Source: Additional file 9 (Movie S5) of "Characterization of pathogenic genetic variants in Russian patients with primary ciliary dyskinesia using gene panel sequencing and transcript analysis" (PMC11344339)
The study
The authors examine 21 Russian families diagnosed with primary ciliary dyskinesia (PCD), an inherited disorder of motile cilia, combining clinical examination, high-speed video microscopy of airway cells, gene-panel sequencing and transcript analysis.

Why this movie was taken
It is one of a set with one movie per proband. It shows live ciliated respiratory epithelial cells brushed from the airway of PCD-#05 II1, a 13-year-old girl with two different variants in DNAH5 (encoding an outer dynein arm heavy chain): intronic c.2052+3G>T and stop-gain c.6763C>T. Whether this sample is nasal or bronchial is not stated. Cells are in saline under a coverslip, unstained; phase contrast, 40X objective, so colours report no marker. The camera was set at 124 frames per second and files were analysed in slow motion; playback rate, scale and clock are not given. Single panel; the first and last frames show different views, so the file may join several clips.

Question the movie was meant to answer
Do the cilia on this patient's cells move, and if so, how?

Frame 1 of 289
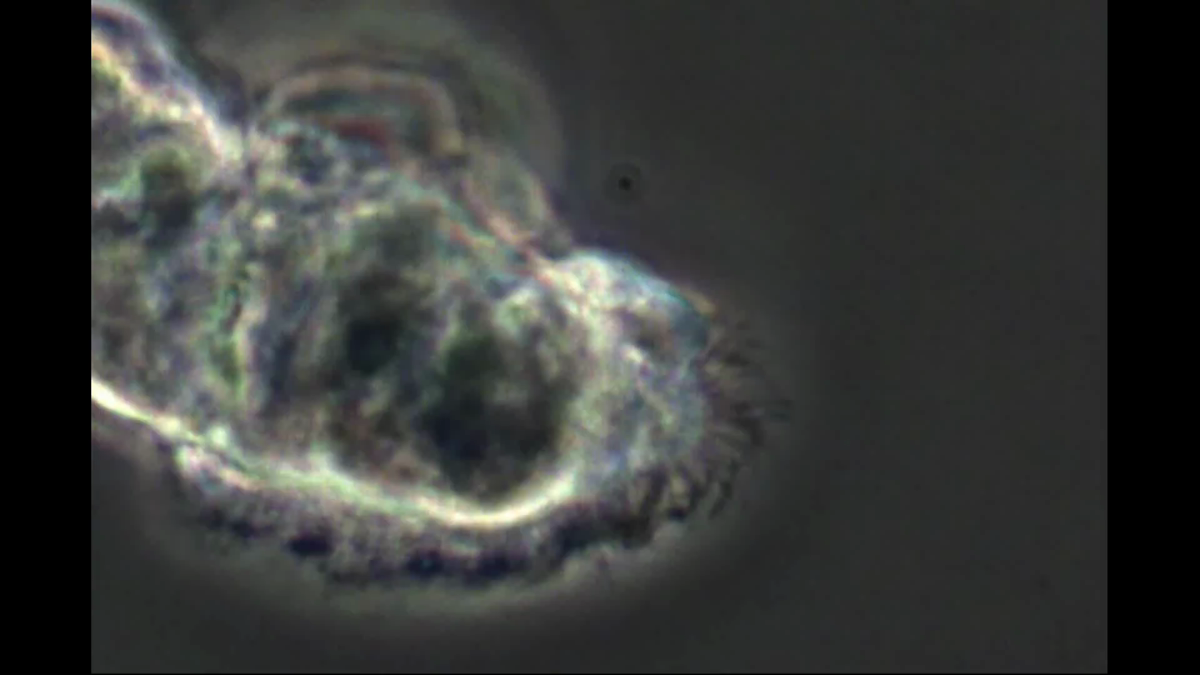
These airway epithelial cells, brushed loose as a clump, still carry their motile cilia: a dense dark band follows one margin, and around the clump's rounded tip short filaments splay outward, separate enough to pick out singly. The bright line beneath the band is probably the cells' apical border, accentuated by phase halo.

In healthy airway, each multiciliated cell bears a few hundred cilia built on a 9+2 microtubule axoneme. Outer and inner dynein arms burn ATP to slide neighbouring doublets, and the axoneme's linkages turn sliding into bending. Outer arms supply most of the power and beat frequency, inner arms shape the bend, and coordinated strokes carry mucus out of the airway.

This girl carries two DNAH5 variants, one near a splice donor site and one stop-gain. If they lie on opposite alleles, little functional heavy chain may remain and outer arms should fail to assemble. In other DNAH5 patients, cilia are immotile or make only small, stiff flickers.

The visible fringe fits the fact that cilia can grow without outer arms, so length and number here reveal little about the defect. A single frame cannot separate still cilia from beating ones; the next frames must test whether the filaments at the tip change angle or curvature.

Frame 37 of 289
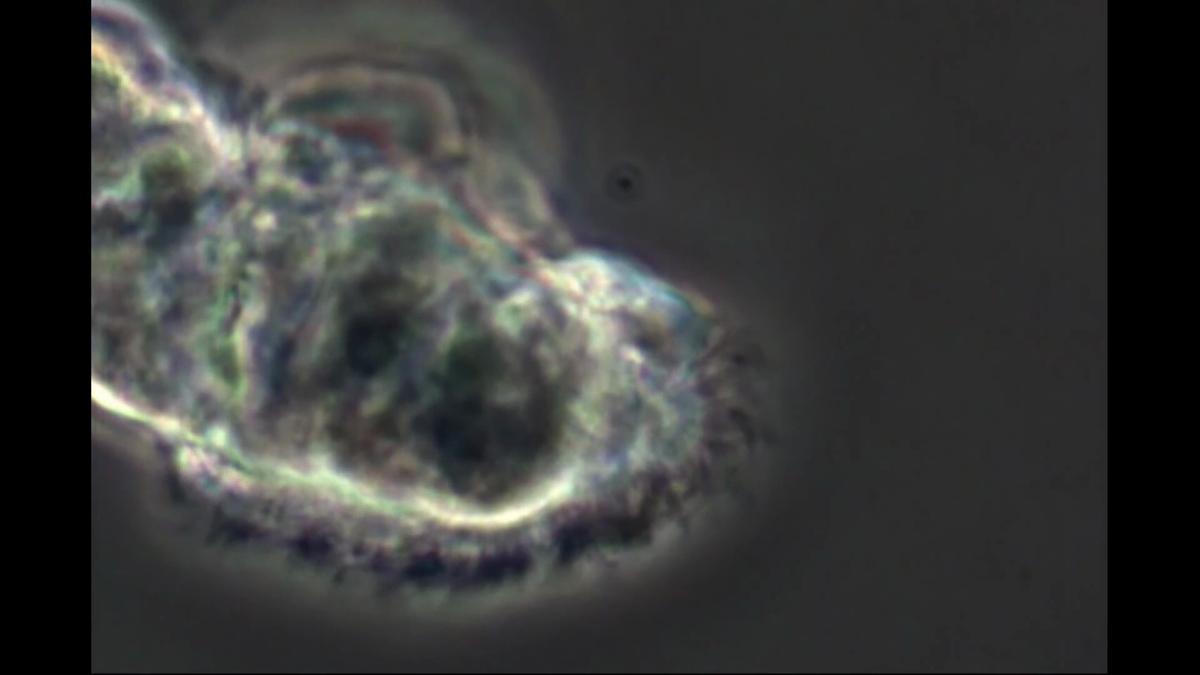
The cilia are moving: around the clump's rounded tip, filaments change angle, curvature and reach, extending outward around frames 13-15, leaning over and hooking through about 16-28, and drawn into shorter, darker tufts by frame 37. Along the lower margin, the band of cilia also regroups into clumps with shifting edges. The cell bodies and apical border barely move, so drift of the whole clump cannot explain this.

The axonemes therefore probably retain some dynein-driven bending. Inner arms could bend cilia weakly without outer arms; alternatively, the +3 splice variant may be leaky, leaving some normal DNAH5 transcript and a few outer arms. Motion alone cannot separate these.

From one frame to the next each cilium moves only a little, and a posture takes tens of milliseconds to change if the 124 frames per second were all kept. A healthy airway beat repeats roughly every 50-140 ms (7-19 Hz, PMC13598022); here no such rhythm is apparent. Neighbouring tufts point in different directions, with no clear travelling wave, which hints at poor coordination. Movement here does not establish effective mucus transport.

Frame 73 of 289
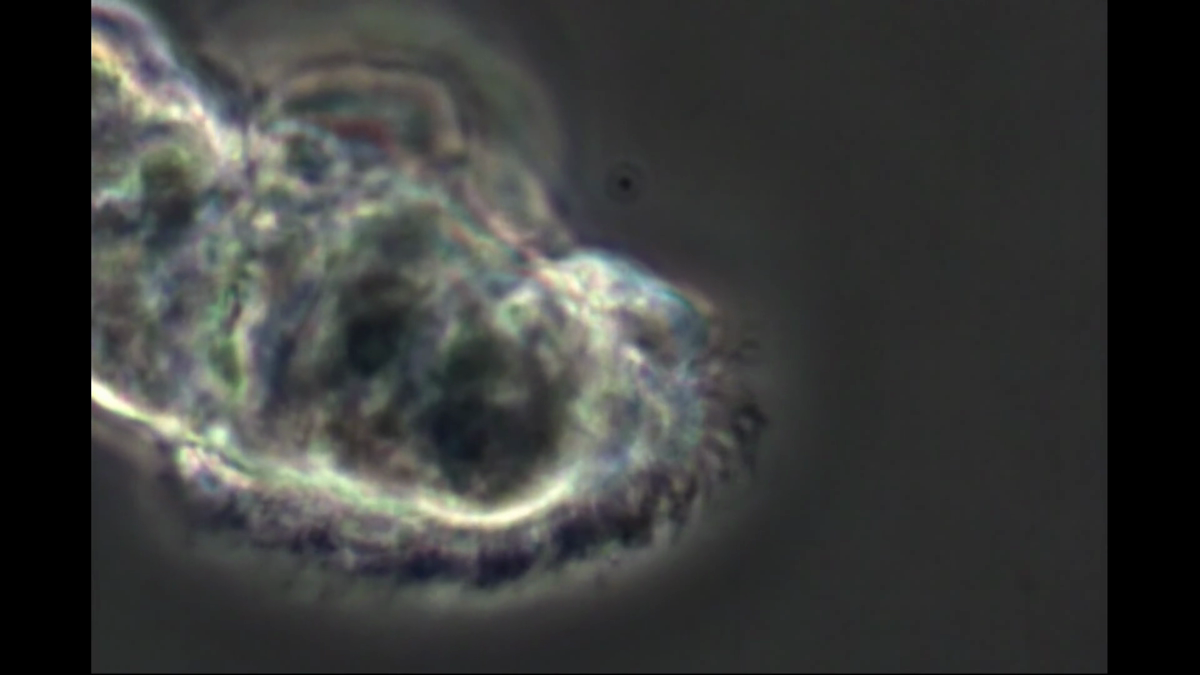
The cilia keep bending without any sign of running down, so the axonemes are probably still spending ATP on dynein-driven sliding. At the clump's tip, filaments splay outward, lean together around frames 61-67, then gather into short, hooked dark tufts by frame 73. Along the lower margin, slanting tips project around frame 55 and later merge into a more even band, while the apical border stays put.

Heat is a poor explanation, because axonemes are stiff enough that it should bend them far less than this. Passive dragging by active neighbours remains possible for individual cilia.

Inner arms alone or some residual outer arms could still supply the force. The small ringed speck beyond the tip never moves and is probably dirt in the optics rather than something in the saline, so it says nothing about flow. The hooked tuft at the tip keeps its lean from about 61 to 73, close to 0.1 s if no camera frames were dropped, so a bend here lasts about as long as a whole healthy beat.

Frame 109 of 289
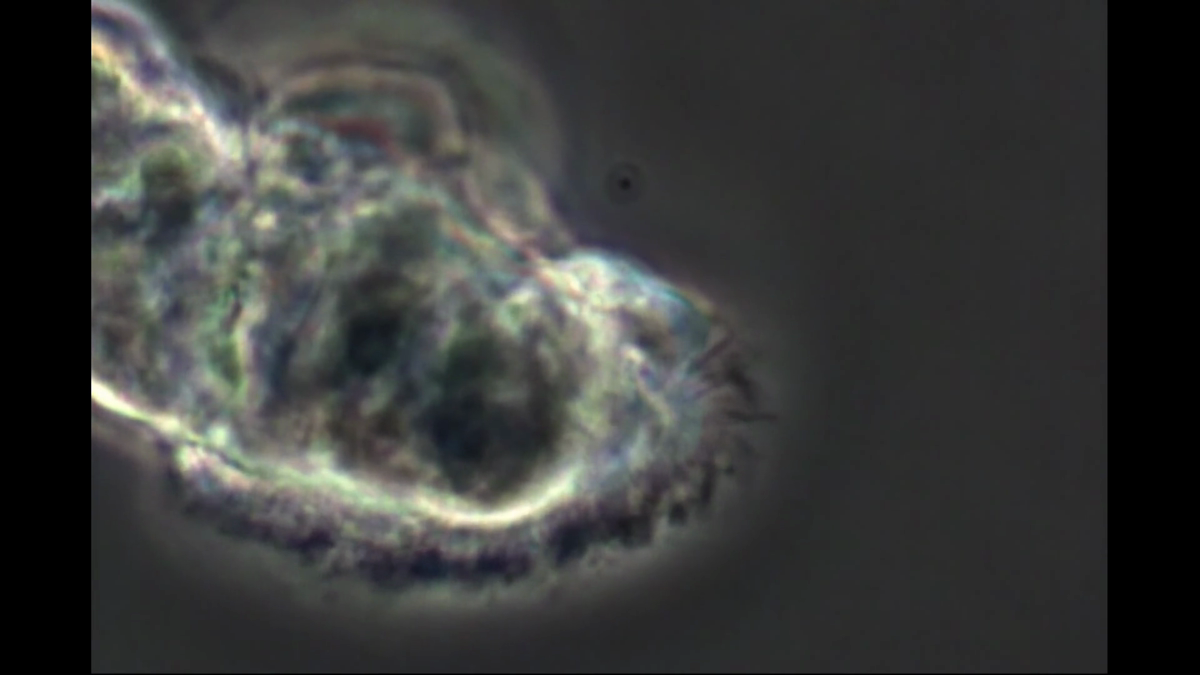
The cilia at the clump's tip keep moving around anchored bases: the hooked tufts of frame 73 unfold outward by about frame 79, stay outward while swinging slowly round through 98, pull back into a tighter fringe around frame 103, then separate into nearly straight filaments by frame 109, one pointing directly away from the cell. These cilia can therefore both bend and straighten, which fits continuing dynein-driven sliding within an elastic axoneme. The outward reach is a real, slow phase of roughly 0.1 s: every frame in between shows the same bundle drifting, with no faster beat hidden inside it.

The cilia along the lower margin keep reshaping too, but relative to how dense the band is they change less, mainly in their tips. One notch between two dark tufts stays in place throughout; it probably marks a cell border or a sparsely ciliated patch. Crowding may hide part of their motion, so the weaker change need not mean weaker motors.

Active cilia are evident, but effective propulsion is not, and either residual outer arms or inner arms alone could explain this.

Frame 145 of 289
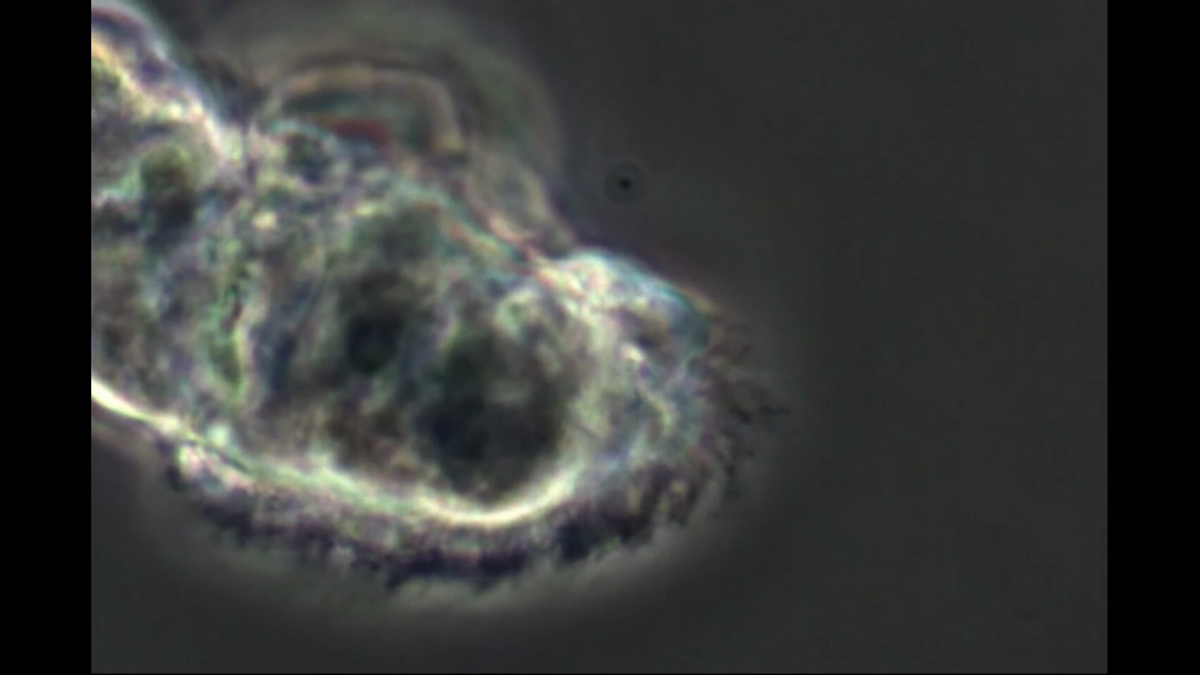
The cilia at the clump's tip go on bending and straightening, and neighbours now group and separate as they do so. The spread filaments of frame 109 curve into hooks by frame 121, lengthen into wavy strands by 127, gather into dark, nearly straight bundles at 133-139, then loosen into a finer fringe by 145. Such short-lived bundles probably form because close cilia push on each other through contact and the fluid between them, although overlap in projection could exaggerate this.

The lower margin is active as well: a slanting tuft projects near the persistent notch at frame 139, and the band's edge is reshaped by 145. Crowding therefore seems a better explanation than stillness here.

The change from hook to straight bundle takes about 80 ms, if no camera frames were dropped, and the bundle is then held for several more frames. In a healthy cilium that time would hold most of a full beat. The cilia also work in saline; in other systems, loss of outer arms weakens beating especially under viscous load, so this motion need not predict mucus clearance.

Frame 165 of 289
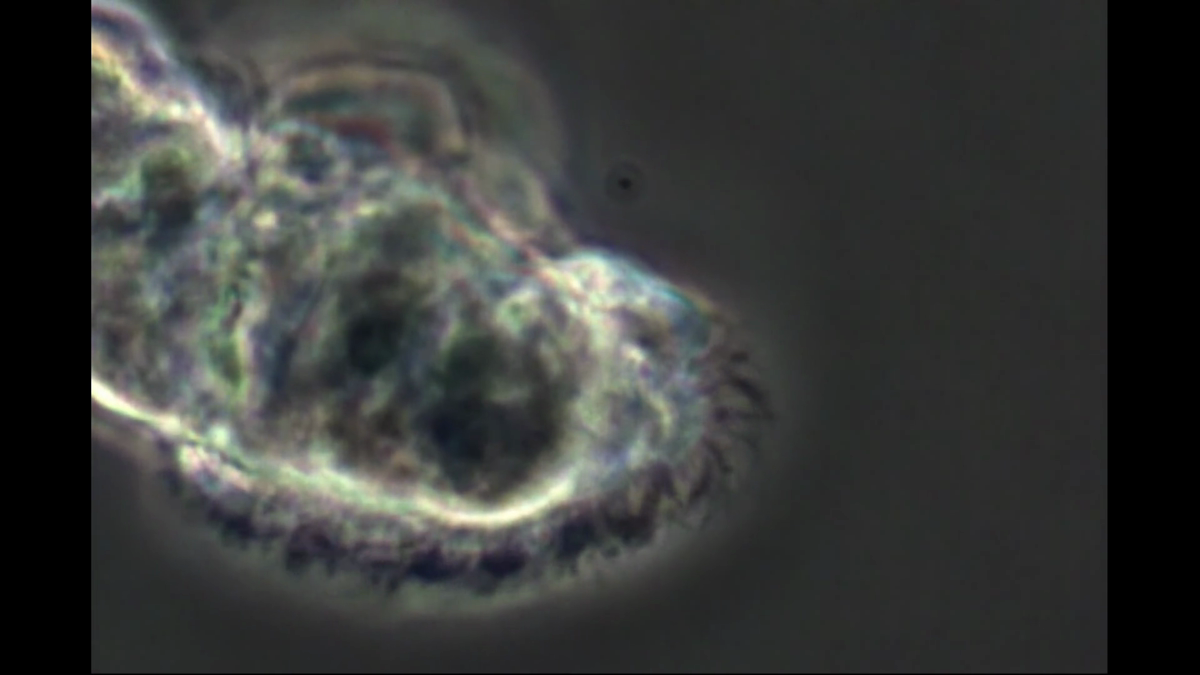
The tip cilia swing from an outward reach into a curled posture and mostly stay there. The fine fringe still extends outward at frames 145-148, leans over at 151-152, is drawn into hooks by 154-158, and keeps a curved, increasingly bundled form through 162-165. If no camera frames were dropped, the swing takes about 50-70 ms and the curl then lasts for at least as long, so about 130 ms holds a single reach-to-curl change where a healthy beat would have gone round once or twice. Neighbouring frames differ only slightly, so no faster cycle is hidden between them. Weak or poorly switched dynein sliding could produce such slow, prolonged bending, and it would fit reduced outer-arm power without proving it.

Along the lower margin, slanting tips remain visible through 158, then the band separates into several dark tufts by 165. Gaps there shift, alongside the persistent notch.

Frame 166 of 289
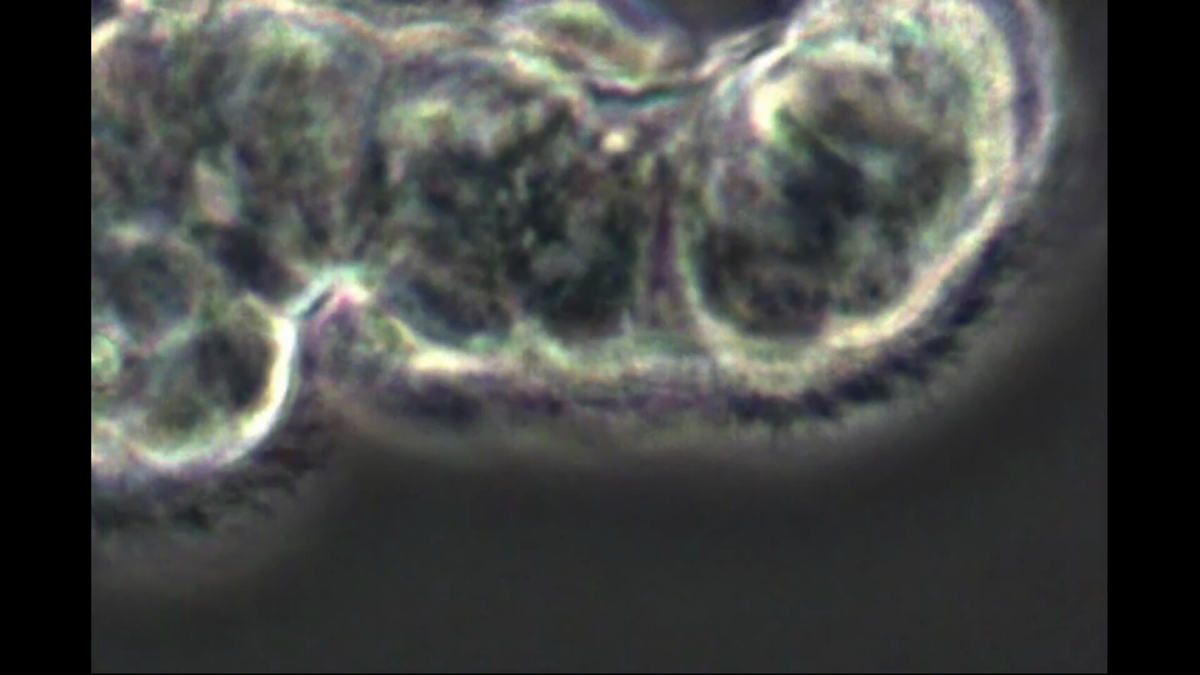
The epithelium shown now is a different strip or a different part of the sample: the whole cell outline is replaced in one frame, so this is a cut to a new clip, not a response by the cells. Several cells remain joined, with their ciliated apical faces turned outward, and a rounded neighbour across a cleft carries its own fringe. The bulging apical surfaces probably reflect lost attachment and tension after brushing.

Dense cilia on so many cells show that ciliogenesis is widespread here, as expected in DNAH5 disease, where the motor is affected rather than cilium assembly. Dark tufts stand out around the rounded end, while the middle of the band is smoother, through focus, overlap or motion blur.

One frame cannot show whether these cilia beat, and the motion of the first clump cannot be assumed here.

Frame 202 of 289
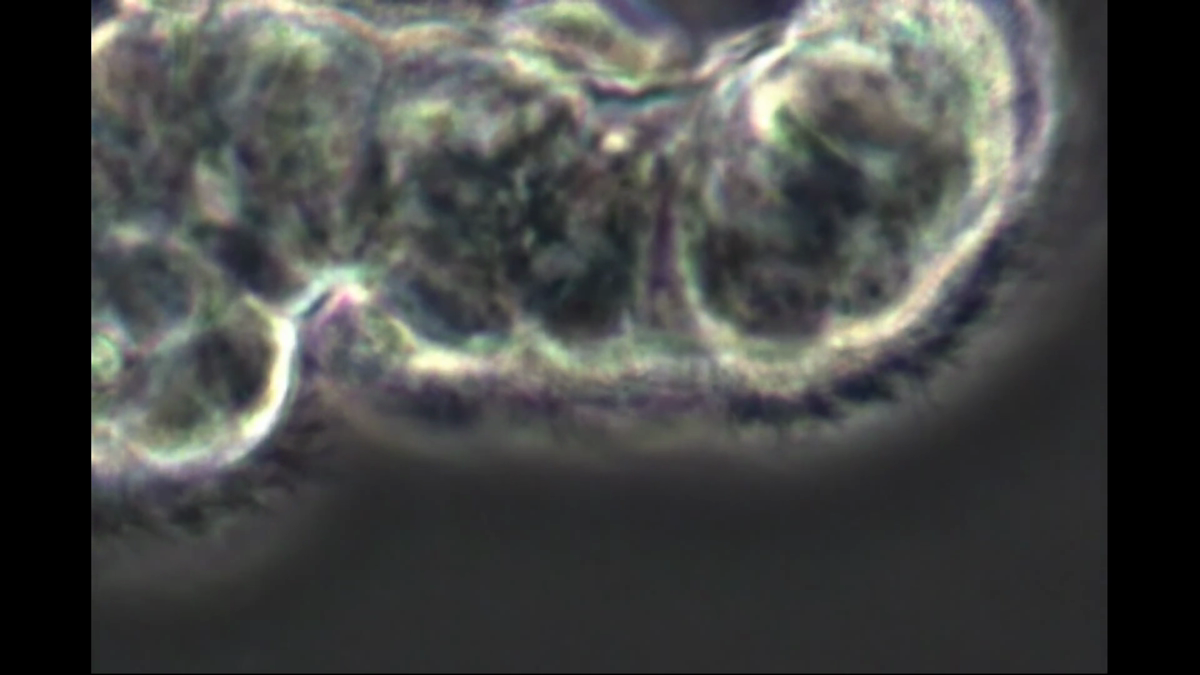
The cilia in this second clip do move, most clearly on the rounded neighbour beside the cleft. There a tuft reaching outward swings slowly around its base, away from the cleft: it points toward the cleft side until about frame 174, narrows into one long dark filament by 181, tilts steadily farther through 187-196, about 30 degrees in all, and by 202 is already swinging back. The outward swing takes about 0.16 s if no camera frames were dropped, which alone is longer than a whole healthy beat. The cell's apical border stays fixed, so the axoneme is bending.

A wide but slow stroke is what reduced dynein power could produce; other DNAH5 patients are reported with immotile or partly immotile cilia and a mean beat frequency under 1 Hz (PMC13598022).

Around the large rounded end, dark tufts sharpen and rearrange slightly without a reversal of lean, and the cell bodies stay still. The middle band is fainter but not still: a fan of slanting cilia near its centre shortens and lengthens. Activity thus appears uneven between regions carrying the same genotype, so local state, crowding or viewing angle probably contributes alongside the motor defect.

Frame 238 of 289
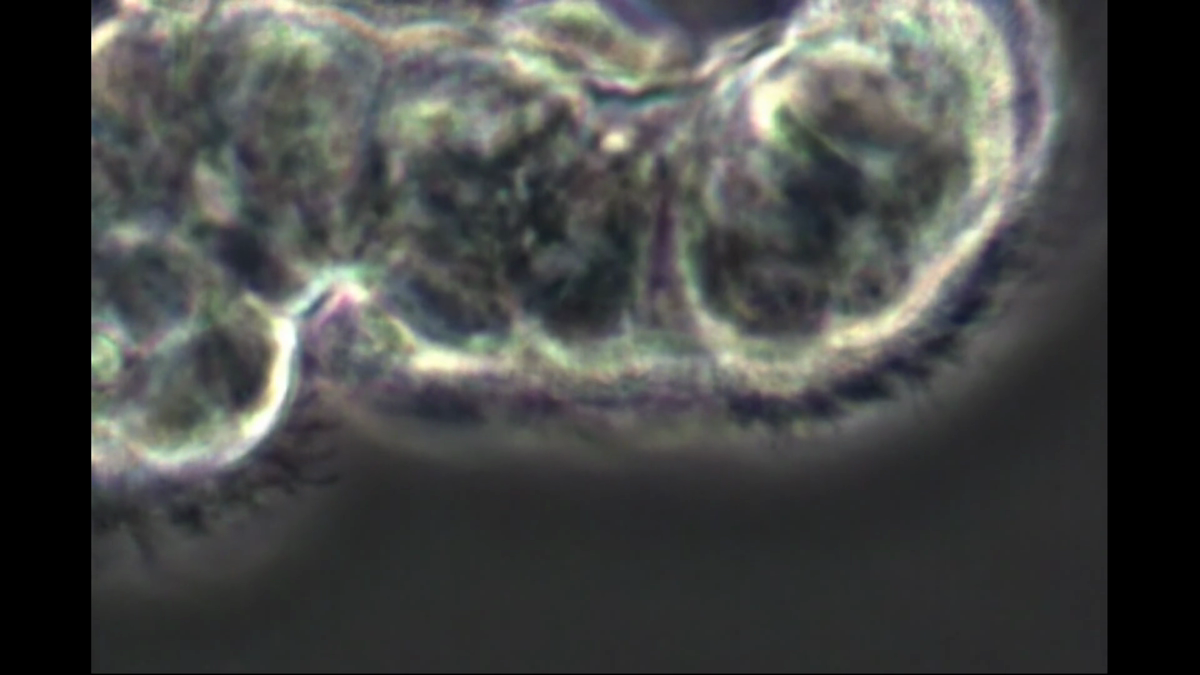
The cilia on the rounded neighbour finish one stroke and begin another. The filament beside the cleft snaps back toward the cleft by about frame 207, in roughly 70 ms, much faster than its outward swing. The tuft then rests there, gathering into a darker, longer bundle by 220-226, before filaments tilt away again through 229-238 and separate, with curved outer ends. If no camera frames were dropped, the rest lasts about 0.15 s. A slow swing, a quick return and a long pause resemble a beat whose switching is delayed, probably by weak dynein sliding. Farther round the same cell, a filament that was part of the leaning fringe points almost straight away from the surface by 238. Because this cell's apical border stays fixed, the bending lies in the axonemes.

Around the large rounded end, the dark tufts keep their lean. Between them, though, at least one fine cilium drifts slowly sideways until about 225-230 and flicks back by 237, so this region is not wholly still. The middle band shows faint slanting streaks that change shape. Neighbouring cells therefore remain unevenly active, with no visible common wave.

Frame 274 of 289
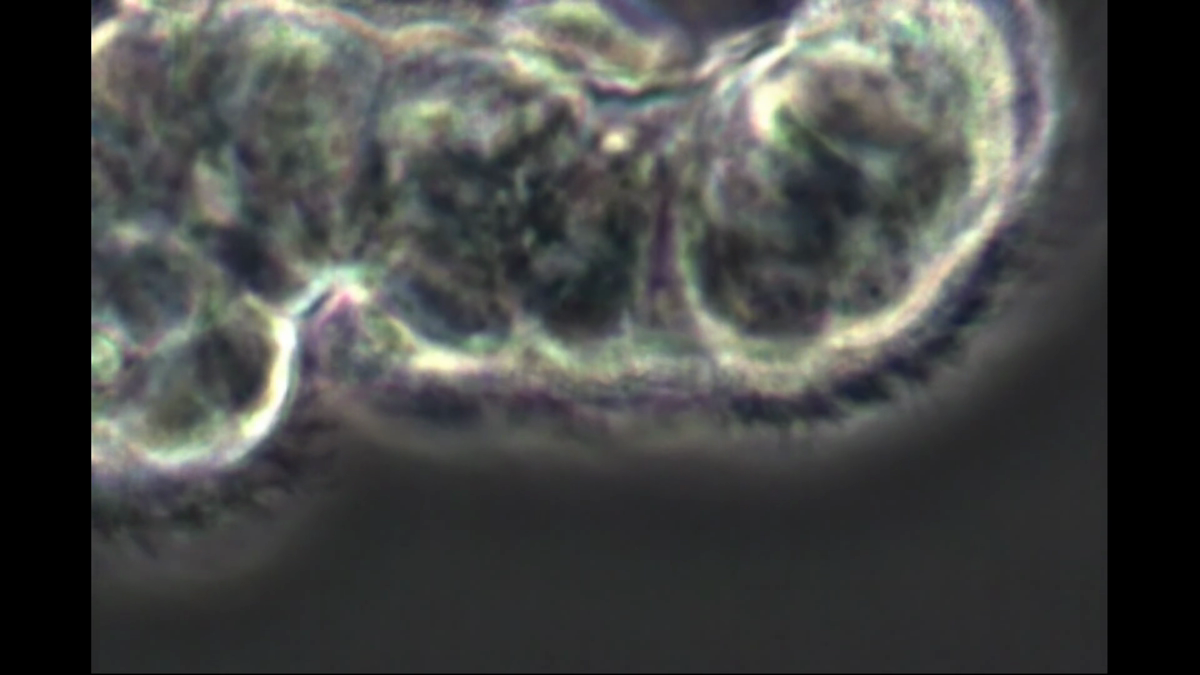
The cilia around the large rounded end appear held in a narrow range of postures: their dark tufts keep the same slant in every frame, while only the tips sharpen, blur and regroup. Consecutive frames show no sweep between them, so a fast beat missed by sampling is not the explanation; weak dynein sliding against a stiff axoneme is a better one, although a stroke along the line of sight would be hidden.

The rounded neighbour's cilia remain more mobile and repeat their stroke. A curved filament near the cleft stays tilted away through about 242-256, then returns by about 262 in some 50 ms, and cilia gather again on the cleft side at 264-270 before blurring at 272-274. This return comes about 0.44 s after the previous one, if no camera frames were dropped, so the stroke repeats at only about 2 Hz, against 7-19 Hz in healthy airway (PMC13598022).

This slow, uneven activity fits outer-arm deficiency, but cannot distinguish residual outer arms from inner arms working alone.

